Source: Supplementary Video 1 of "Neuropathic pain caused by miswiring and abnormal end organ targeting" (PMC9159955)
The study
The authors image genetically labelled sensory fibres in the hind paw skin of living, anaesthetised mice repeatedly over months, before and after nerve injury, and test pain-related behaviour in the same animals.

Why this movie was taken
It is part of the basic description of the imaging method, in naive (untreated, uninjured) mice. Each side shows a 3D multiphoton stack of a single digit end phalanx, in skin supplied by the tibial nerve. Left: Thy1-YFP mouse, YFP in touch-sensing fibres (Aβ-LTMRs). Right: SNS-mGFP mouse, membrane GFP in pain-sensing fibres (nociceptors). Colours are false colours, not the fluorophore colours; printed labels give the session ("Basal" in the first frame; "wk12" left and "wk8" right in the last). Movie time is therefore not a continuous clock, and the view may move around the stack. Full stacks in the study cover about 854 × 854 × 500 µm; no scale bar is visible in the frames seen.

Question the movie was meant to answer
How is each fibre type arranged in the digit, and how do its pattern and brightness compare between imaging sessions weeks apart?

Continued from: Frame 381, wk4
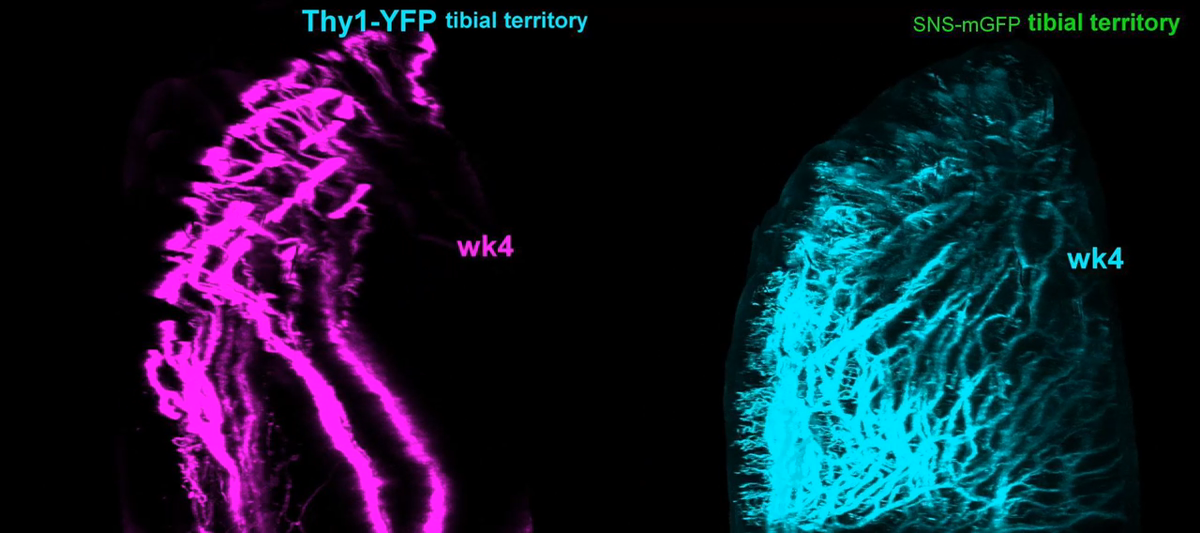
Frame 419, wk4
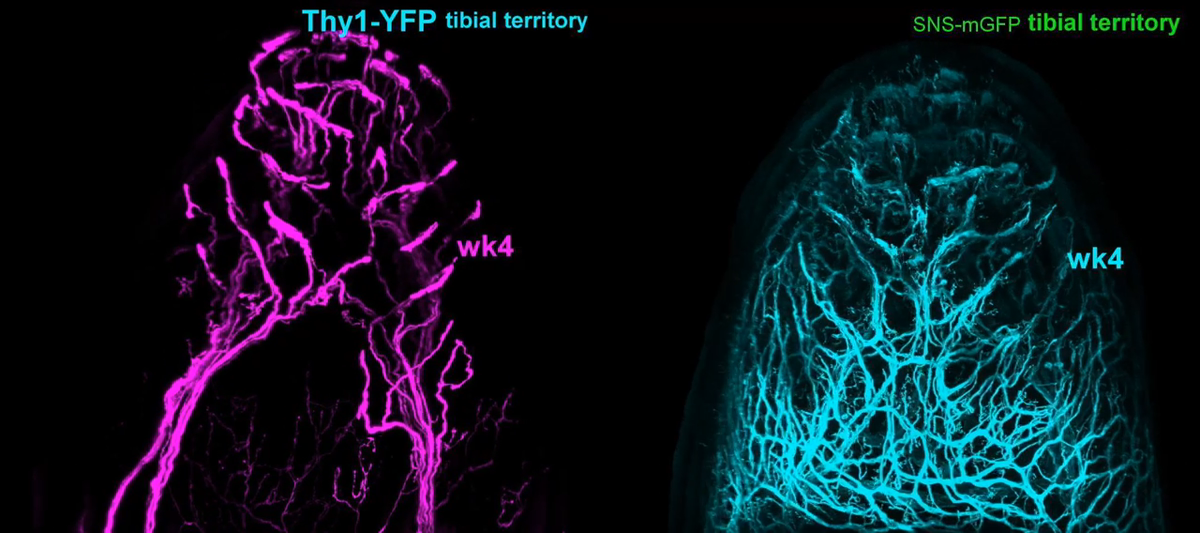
Neither population changes; the same four-week volumes continue through edge-on to the opposite face, so the paired Aβ-LTMR strands and the looser bundle exchange sides and several routes separate.

The looser bundle sends its hooked branch out at the skin side, then across the pad to a blunt end, so it probably serves one superficial touch site near the midline; a second branch loops toward the flank. A slender axon stays visible between the midline limb and the looser bundle as the angle changes. It was already faintly present at baseline and at Day 3, so touch axons from the two flanks may lastingly overlap at the midline, though a link is unproven. The fine proximal arbors, stacked on the skin side when edge-on, spread into separate beaded trees, consistent with superficial terminals.

Nociceptors open from a dense layer into a mesh whose strands gather centrally and fan distally. Their outward fringe fades as it turns into the line of sight, not because endings withdraw.

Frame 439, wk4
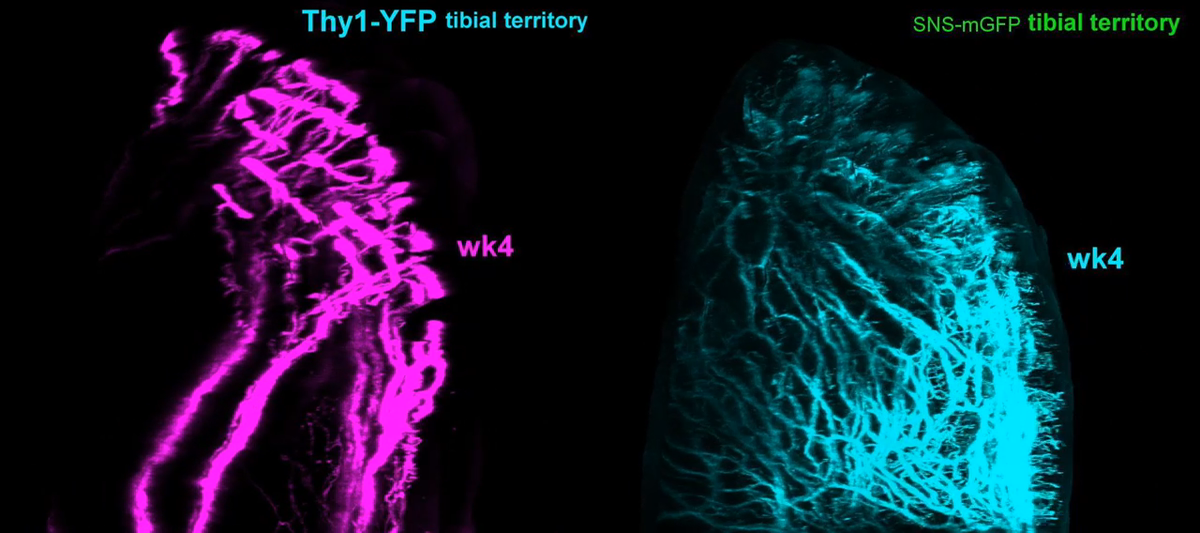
Neither population changes; the same four-week volumes turn from the opposite face toward edge-on, which separates supply axons from terminals. The paired Aβ-LTMR strands part widely: the deeper one runs along the flank toward its isolated limb, as noted earlier, while the shallower one crosses the pad and fans into stout limbs. A short spur beside the midline limb, foreshortened face-on, lengthens into a knob directed at the skin, so this crossing branch probably feeds several touch sites at different depths. The slender axon between it and the looser bundle persists through moderate angles, then is lost in overlap, leaving a link possible but unproven.

Faint lines on the deep flank repeat the fork and side branch of the far-flank strand and move with the tissue, so they are that strand, dimmed by depth or display, rather than skin outline.

Nociceptors again compress into a skin-side layer with a short outward fringe. Their deeper flank stays an open mesh, with long fibres converging distally, consistent with plexus axons supplying denser superficial endings.

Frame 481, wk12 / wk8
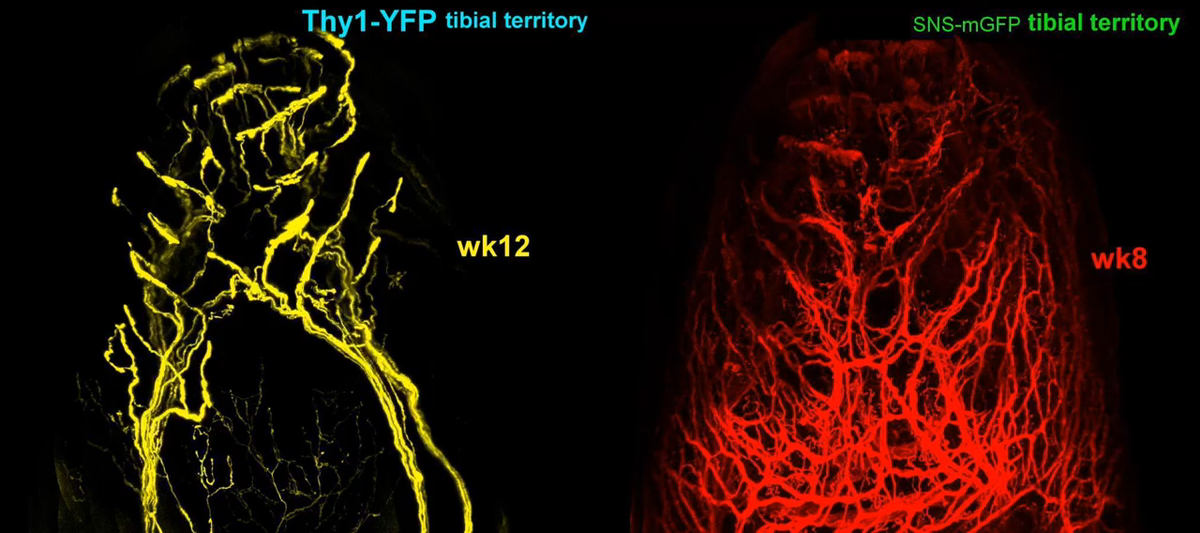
By twelve weeks for Aβ-LTMRs and eight for nociceptors, uninjured axons of both classes still hold their main routes, so stability now spans months. Once the four-week volumes swing through edge-on to face-on, the touch fibres can be matched branch by branch. The hooked branch keeps its bend and blunt end, the paired strands give off the same midline and flank limbs, and the proximal arbors and tip tiers persist. Individual touch sites probably therefore keep their axons. The closed loop on the looser bundle is also unchanged from four weeks, so whatever made it differ from its open baseline form had happened earlier.

The slender axon between the midline limb and the looser bundle is there again at twelve weeks, as at baseline, making chance overlap less likely, though a true link is still unproven.

Nociceptors keep their mesh, distal fan and transverse tip clusters. Their extra fine flank fibres accompany a more visible skin background, so display and angle probably explain them. Free endings may still turn over with the epidermis, and brightness cannot be compared.

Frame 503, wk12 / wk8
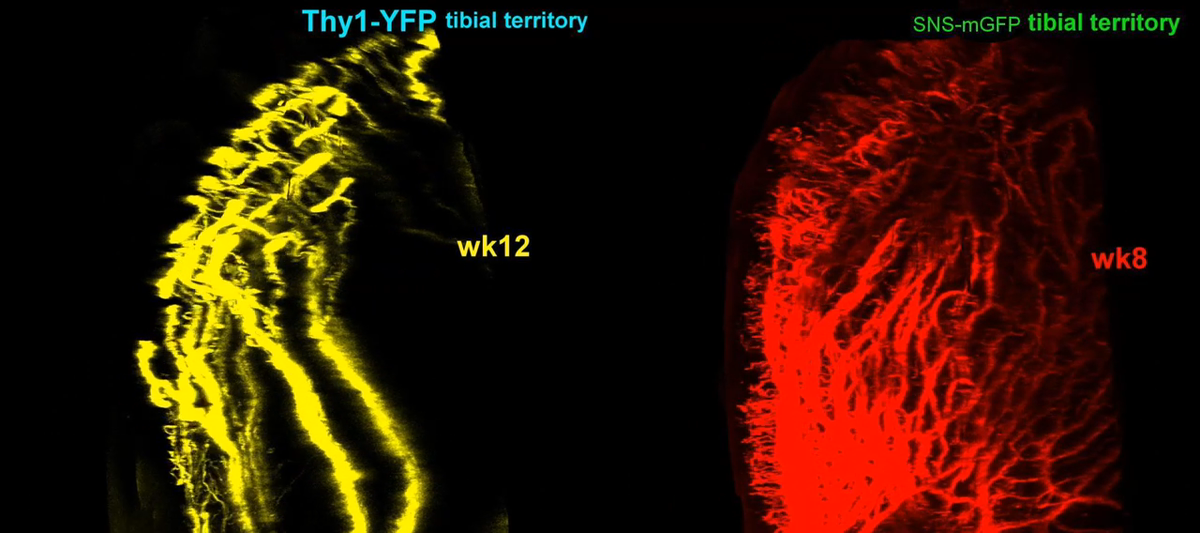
Neither population changes; the same twelve- and eight-week volumes turn from face-on toward edge-on, showing that depth layering, like branching, outlasts weeks of skin renewal. The looser Aβ-LTMR bundle again splits: thick strands and the hooked branch swing to the skin side, while fainter parallel axons run deeper and continue distally, as at four weeks. The slender axon from the midline limb stays in contact with the bundle through moderate angles and seems to meet these deeper axons rather than the hook. A cross-midline route is thus more plausible, though overlap finally hides it. The fine arbors sweep skinward of the trunks, and the paired strands part by depth.

Nociceptors compress into a dense layer with a comb-like fringe facing the skin, above an open, deeper flank mesh. The layer of probable epidermal endings therefore persists at eight weeks, even if individual endings are replaced. Strand thickening remains axial blur.

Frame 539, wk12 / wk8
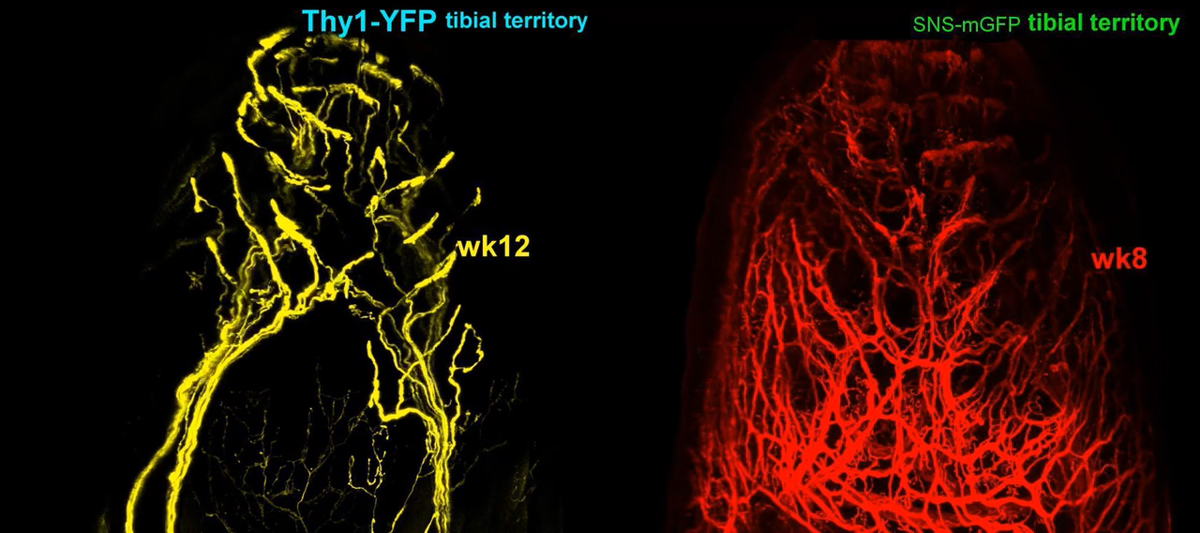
Neither population changes; the same twelve- and eight-week volumes turn through edge-on to the opposite face, and this helps trace the supply of individual touch sites. The slender axon beside the Aβ-LTMR midline limb keeps reaching the looser bundle as the view opens, where it meets or crosses another thin axon descending from the distal pad. A cross-midline route is still plausible, but this may be a crossing point rather than a link.

The fine proximal arbors swing from a stack on the skin side into separate beaded trees. Several stems run proximally out of view without visibly joining either bundle, so my earlier idea that deeper axons feed them remains unproven; they may have their own superficial supply.

Nociceptors open from a dense layer into a mesh around unlabelled gaps, with strands radiating from a proximal flank hub and transverse clusters at the tip. Their fringe fades as it turns into the line of sight, not because endings withdraw.

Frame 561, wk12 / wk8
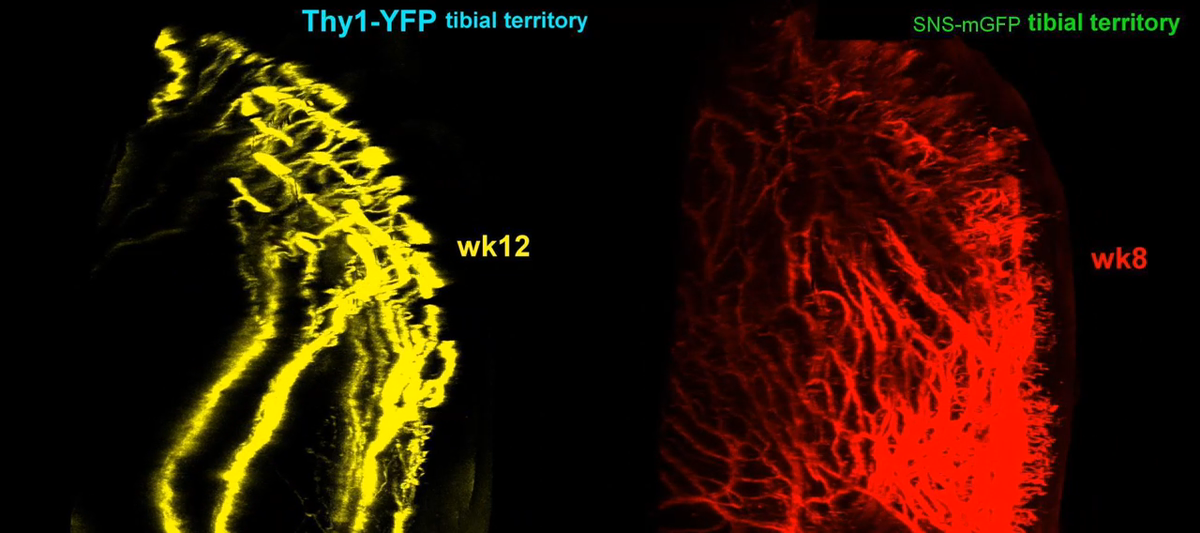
Neither population changes; the same twelve- and eight-week volumes turn from the opposite face toward edge-on, and a dim touch route becomes clearer. Faint, branched Aβ-LTMR fibres on the deep flank run toward the outermost tip branch and repeat the fork and side branch of the far-flank strand. They move with the tissue, as axons rather than skin outline would. This deep strand, bright at two weeks and faint at four, thus persists at twelve, and its changing visibility probably reflects depth and display rather than loss and regrowth. The crossing trunk's limbs and the tip tiers line up as a row of blunt ends along the curved pad, consistent with touch end organs at a shared shallow depth. The slender cross-midline axon is again lost in overlap.

Nociceptors compress into their dense skin-side layer, whose fringe stops short of the faint outer skin outline. The gap is probably dead cornified epidermis, with free endings confined to the living layers beneath.

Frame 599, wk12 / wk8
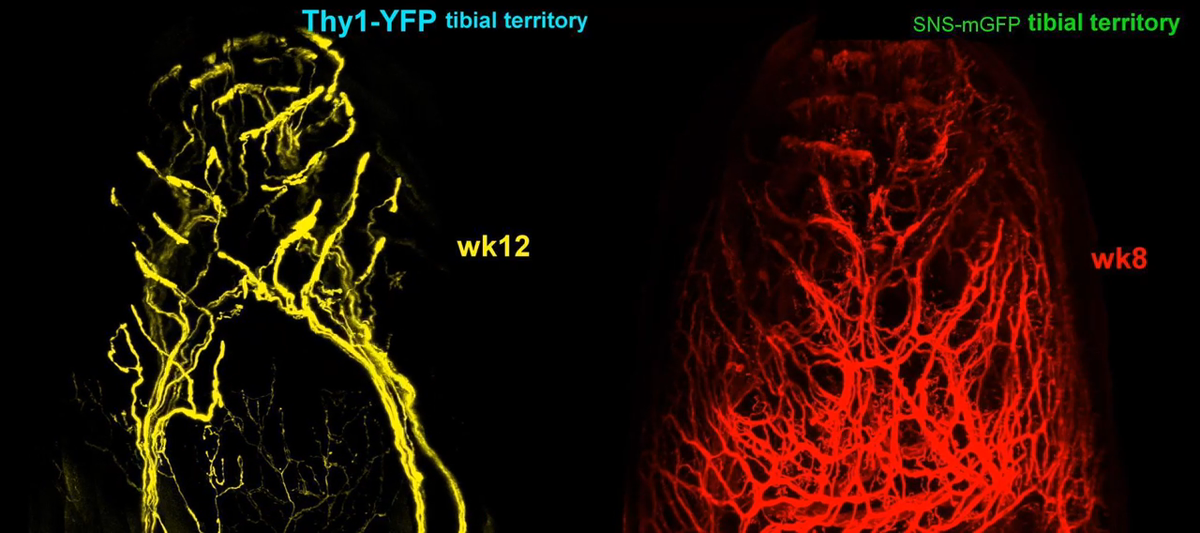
Neither population changes; the same twelve- and eight-week volumes turn through edge-on and complete a full turn back to face-on, and the view from this flank helps test two touch routes. The slender Aβ-LTMR axon between the midline limb and the looser bundle appears connected again soon after the edge-on view and stays so to face-on. Contact now holds when approached from either side, so a cross-midline route gains support, though axons may touch without sharing a parent. A small beaded tuft beside it, present since baseline, moves with the tissue and is probably a fine terminal. The hooked branch reaches the skin side at its farthest when edge-on, fitting a superficial touch site.

The paired strands cross the looser bundle in projection, separate, and resolve into parallel threads, consistent with several axons sharing each route.

Nociceptors open from their dense layer into looping mesh. The fringe shrinks, and fine puncta stand out near the tip clusters, perhaps endings seen end-on as they rise toward the epidermis.

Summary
In the uninjured toe, touch and pain fibres supply the same kind of skin through different architectures, and both keep their main layout throughout. Aβ-LTMRs travel in bundles along both flanks, climb toward the pad, and peel off into discrete blunt or knobbed branches, probably at Meissner corpuscles, which mouse hind paws hold only in footpads and digit tips (PMC7960770). In one Thy1-YFP line, labelled glabrous endings were Meissner-like and did not supply Merkel cells (PMC4351979), though this study's line may differ. Nociceptors form a dense mesh, probably dermal, with fine skin-facing processes that are probably epidermal free endings.

Baseline views set out these patterns. Each session is one full turn of a stored volume, so opposite faces appear as mirror images and all movement within a session is rotation. Edge-on views show the layering: Aβ-LTMR trunks run beneath shallow rows of branches, while nociceptors pack densely under the pad surface and thin with depth. At wk4, and at wk12 (Aβ-LTMRs) and wk8 (nociceptors), the main trunks, many limbs, tip tiers, mesh and distal clusters remain recognisable. Even a deep, dim far-flank touch strand can be found in every session. Supplying axons therefore persist, although fine endings may still turn over.

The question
The movie answers arrangement clearly and stability partly. The face-on Basal frame contrasts sparse, tiered Aβ-LTMR branches with the nociceptor mesh; the edge-on Day 3/Day 4 and wk2 frames show their depth. Comparing Basal with the face-on wk12/wk8 frames shows that main routes and many branches of both classes persist, and the wk4 and wk12 touch patterns match closely. Single fine endings cannot be followed reliably because angle and sharpness vary.

Brightness is not answered. Mean displayed fibre signal in face-on views stays within about 15% between sessions, but roughly 13–22% of Aβ-LTMR and 3–15% of nociceptor signal is clipped, and false colour, display and depth differ. This agrees with stability without testing it. Only one digit per line is shown, without measurements.

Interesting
1. A slender Aβ-LTMR axon seems to join the midline limb to the opposite bundle, faintly at Basal and clearly at Day 3, wk4 and wk12. Touch sites near the midline might receive axons from both flanks, perhaps buffering loss of one branch. Confidence is moderate for contact, low for shared supply. Sparse single-axon labelling, or laser cutting one flank, would test this.

2. Nociceptor clusters near the tip resemble the Aβ-LTMR tiers. Annotated companion movies of this study mark such structures in both lines as Meissner corpuscle zones, so nociceptors probably mesh over the same touch organs. Confidence is fairly high for this, though the animals differ and this movie has no end-organ marker. Dual labelling in one mouse with S100 would show whether each corpuscle receives both.

3. One Aβ-LTMR terminal on the looser bundle is an open U at Basal and Day 3, but meets a neighbouring branch as a closed loop from wk2 through wk4 and wk12, while nearby trunks hold position. Terminals may remodel locally on stable axons, here within about two weeks. Confidence is low, since tilt or a thin segment below display level could explain it. Registered 3D tracing at weekly intervals, with fixed settings and repeat same-day scans, would test it.

